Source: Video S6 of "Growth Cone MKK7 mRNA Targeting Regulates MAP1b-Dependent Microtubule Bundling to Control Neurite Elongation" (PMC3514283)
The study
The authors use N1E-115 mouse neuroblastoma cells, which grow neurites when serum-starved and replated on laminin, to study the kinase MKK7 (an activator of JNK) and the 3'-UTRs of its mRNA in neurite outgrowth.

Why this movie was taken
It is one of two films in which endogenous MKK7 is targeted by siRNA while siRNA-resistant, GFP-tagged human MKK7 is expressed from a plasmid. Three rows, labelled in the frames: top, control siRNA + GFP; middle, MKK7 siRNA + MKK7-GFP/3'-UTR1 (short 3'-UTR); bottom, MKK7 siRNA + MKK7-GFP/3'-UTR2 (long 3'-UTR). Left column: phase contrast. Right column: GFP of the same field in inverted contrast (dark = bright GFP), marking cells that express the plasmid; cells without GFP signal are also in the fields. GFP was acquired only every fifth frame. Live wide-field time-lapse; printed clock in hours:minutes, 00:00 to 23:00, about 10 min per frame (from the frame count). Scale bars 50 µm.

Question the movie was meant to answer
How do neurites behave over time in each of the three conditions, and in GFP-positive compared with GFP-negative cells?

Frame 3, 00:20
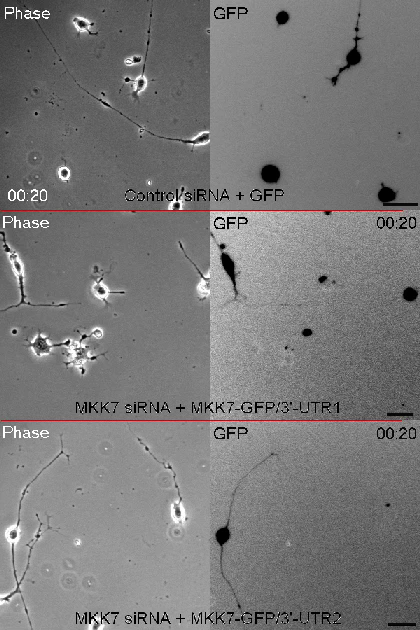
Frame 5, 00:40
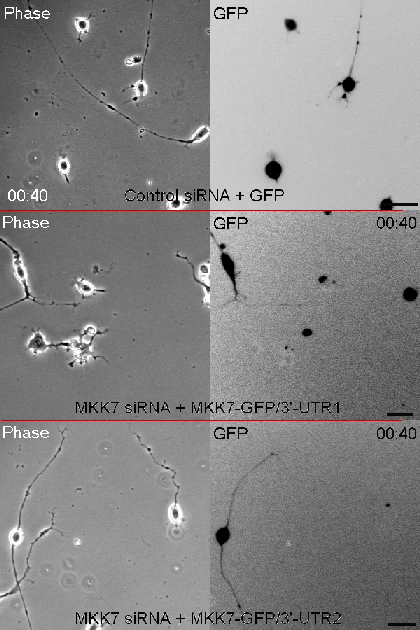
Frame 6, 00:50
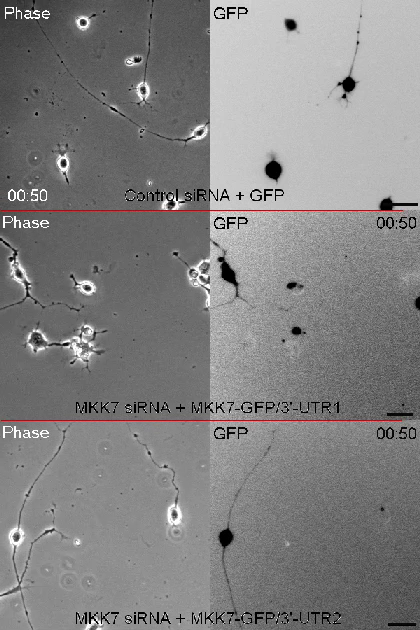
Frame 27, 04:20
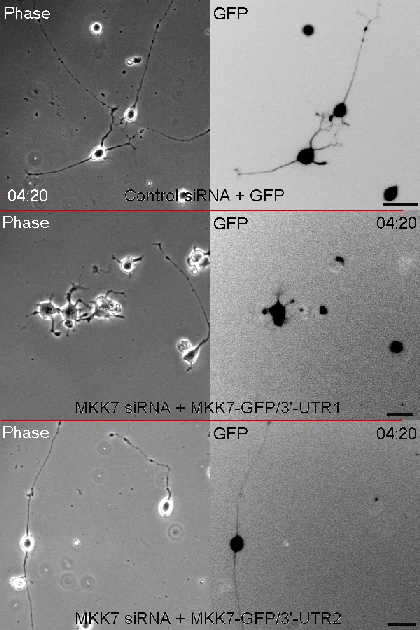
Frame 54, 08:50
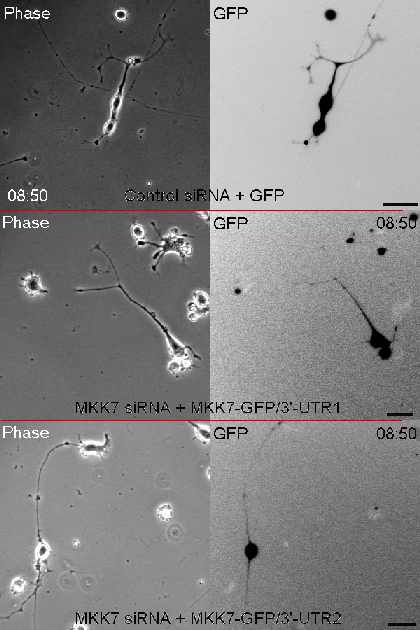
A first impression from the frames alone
Neurites are lost in two modes: slow reeling-in in controls, sudden snapping in the siRNA fields, rescued or not. The lower control cell draws in its roughly 100 µm neurite over about three hours behind a bulb, and a GFP-negative control neurite end creeps toward the GFP-positive somata over a similar time. In the siRNA fields the large losses take about 10-30 minutes: the GFP-negative cells at 04:00-04:10, 04:50-05:00 and 05:10-05:30, the UTR1 branch at 00:20, and the UTR2 lower neurite at 20:20-20:30. Inference: MKK7-JNK signalling may determine how a shaft fails (adhesion or microtubule catastrophe versus controlled withdrawal) more than whether it is lost, and neither construct may fully restore the slow mode. The sample is very small, and the control somata moved during the slow losses.

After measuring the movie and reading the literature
Control neurites also vanish within ten minutes
Long nerve-like processes can disappear within one ten-minute frame in cells lacking MKK7, but two such losses were also found in control cells, one of them in this same film, so a clean slow-versus-sudden split between conditions does not hold.

The test this claim needs, a blind count of every retraction with speeds for each condition, was not done; an automatic attempt failed its positive control. What could be tested is the reader's own refuting condition: do controls ever lose 100 µm within ten minutes? They do, though equal frequency is not shown.

The first reader proposed that control neurites are drawn in slowly while neurites in MKK7-siRNA fields snap, rescued or not. Individual events are real. One control neurite shrinks gradually, from 102 µm at 05:50 to 43 at 08:00 after subtracting soma position, with a bulb at its tip. In the siRNA rows three cells lose at least 100 µm within one interval: branches of 241 and 150 µm (UTR2), 173 µm (UTR1) and 116 µm (UTR2). Two of the reader's five fast cases are weak. The UTR1 branch at 00:20 only shortens. The GFP-positive UTR2 neurite at 20:20 keeps a visible thread, and it was the main evidence that a construct fails to restore slow withdrawal.

Two losses of 100 µm or more occur in controls, in two of three independent control clips. In this film 121 µm of shaft vanishes between 10:20 and 10:30. In Video S2 a control cell loses a branched arbor, with segments of 157, 86 and 79 µm, between 02:39 and 02:49 and is motile just afterwards. Smaller control losses of 71 and at least 52 µm also take one interval. Against my reading: Video S9 control showed no such loss in sampled frames, the S6 control somata are out of field, and the rejected detector found more losses in the S6 siRNA rows, though fewer in the S2 knockdown than in its control.

Sampling explains the impression. The control field is smaller, and Video S5 repeats the same control clip, so it is no replicate. One of the three fast siRNA-row cells rounds, blebs and does not regrow.

The paper already reports that MKK7-depleted neurites are unstable, retract often and live for less time. I found no retraction speeds in the passages and figures opened; Figs S7 and S9-S11 remain unopened. In NG108-15 cells bulbs and retraction fibres are described as subtypes of ordinary retraction. The best reading is that both speeds belong to normal N1E-115 behaviour. Cause, mechanism and any shift in their ratio are untested.

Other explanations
1. MKK7-JNK loss switches withdrawal from controlled to snapping, unrescued by either construct. Seen for: 3 fast losses in siRNA rows. Against: 2 fast losses of 100 µm or more in controls; the three siRNA-row losers were read as GFP-negative (the UTR1 one touches a GFP-positive round cell, so its status is less sure), and the GFP-positive UTR2 case is incomplete. About 5%.

2. MKK7 loss raises the frequency of retraction without changing speed, in line with the paper's shorter lifetime (Fig 4E). Compatible with the best explanation; speed part untested. About 60%.

3. Rounding or death. Seen in 1 of 3 fast siRNA-row losers: the UTR2 right-hand cell blebs, rounds and does not regrow; its centroid shifts about 10 px to 23:00. Against as a general account: the S2 control cell is still motile after its loss. About 60% for that cell; no death marker.

4. Mechanical pull or contact. In S2 control another cell sits on the neurite just before the loss. About 30% for some events; untested.

5. Splice or focus jump. Against: neighbours continuous, no repeated frames in S6, S2 clock steps 10 min. Under 3%.

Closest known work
Nearest: PMC3514283 (source; passages and four figures opened). Same cells and films; reports instability, frequent retraction and shorter neurite lifetime in MKK7 KN. Differs: no comparison of retraction speed in what I read.
PMC3705140 (passages opened): two modes of growth-cone collapse in NG108-15; retraction bulbs and fibres described as subtypes of conventional neurite retraction that arise from local adhesion differences. Differs: other cell line, growth-cone scale, no MKK7.
PMC10165398 (abstract only): partial loss of adhesion triggers rounding of interphase cells; not neuronal.
Left as new: nothing that the data support. The control losses only refute the proposed split.

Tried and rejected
An automatic ridge-loss detector was meant to count events per µm-hour. Taken at face value it went against my reading within S6: losses of 50 µm or more were 0 in control, 50 in UTR1 and 22 in UTR2, and 1 in S9 control; in S2 it went the other way (46 control, 27 KD). It is not used because it failed its positive control (the 121 µm control loss scored 44, the 71 µm loss 41) and the top siRNA-row hits in the montage were mostly moving somata and short processes. It served only to nominate events. A first tracing of the UTR2 04:00 neurite missed the line (1.9% before and 1.7% after); a least-cost path replaced it. One S2 segment line also misses the moving branch a frame before (0.2% at frame 16), since lines are fixed. S5 was rejected as a control replicate.

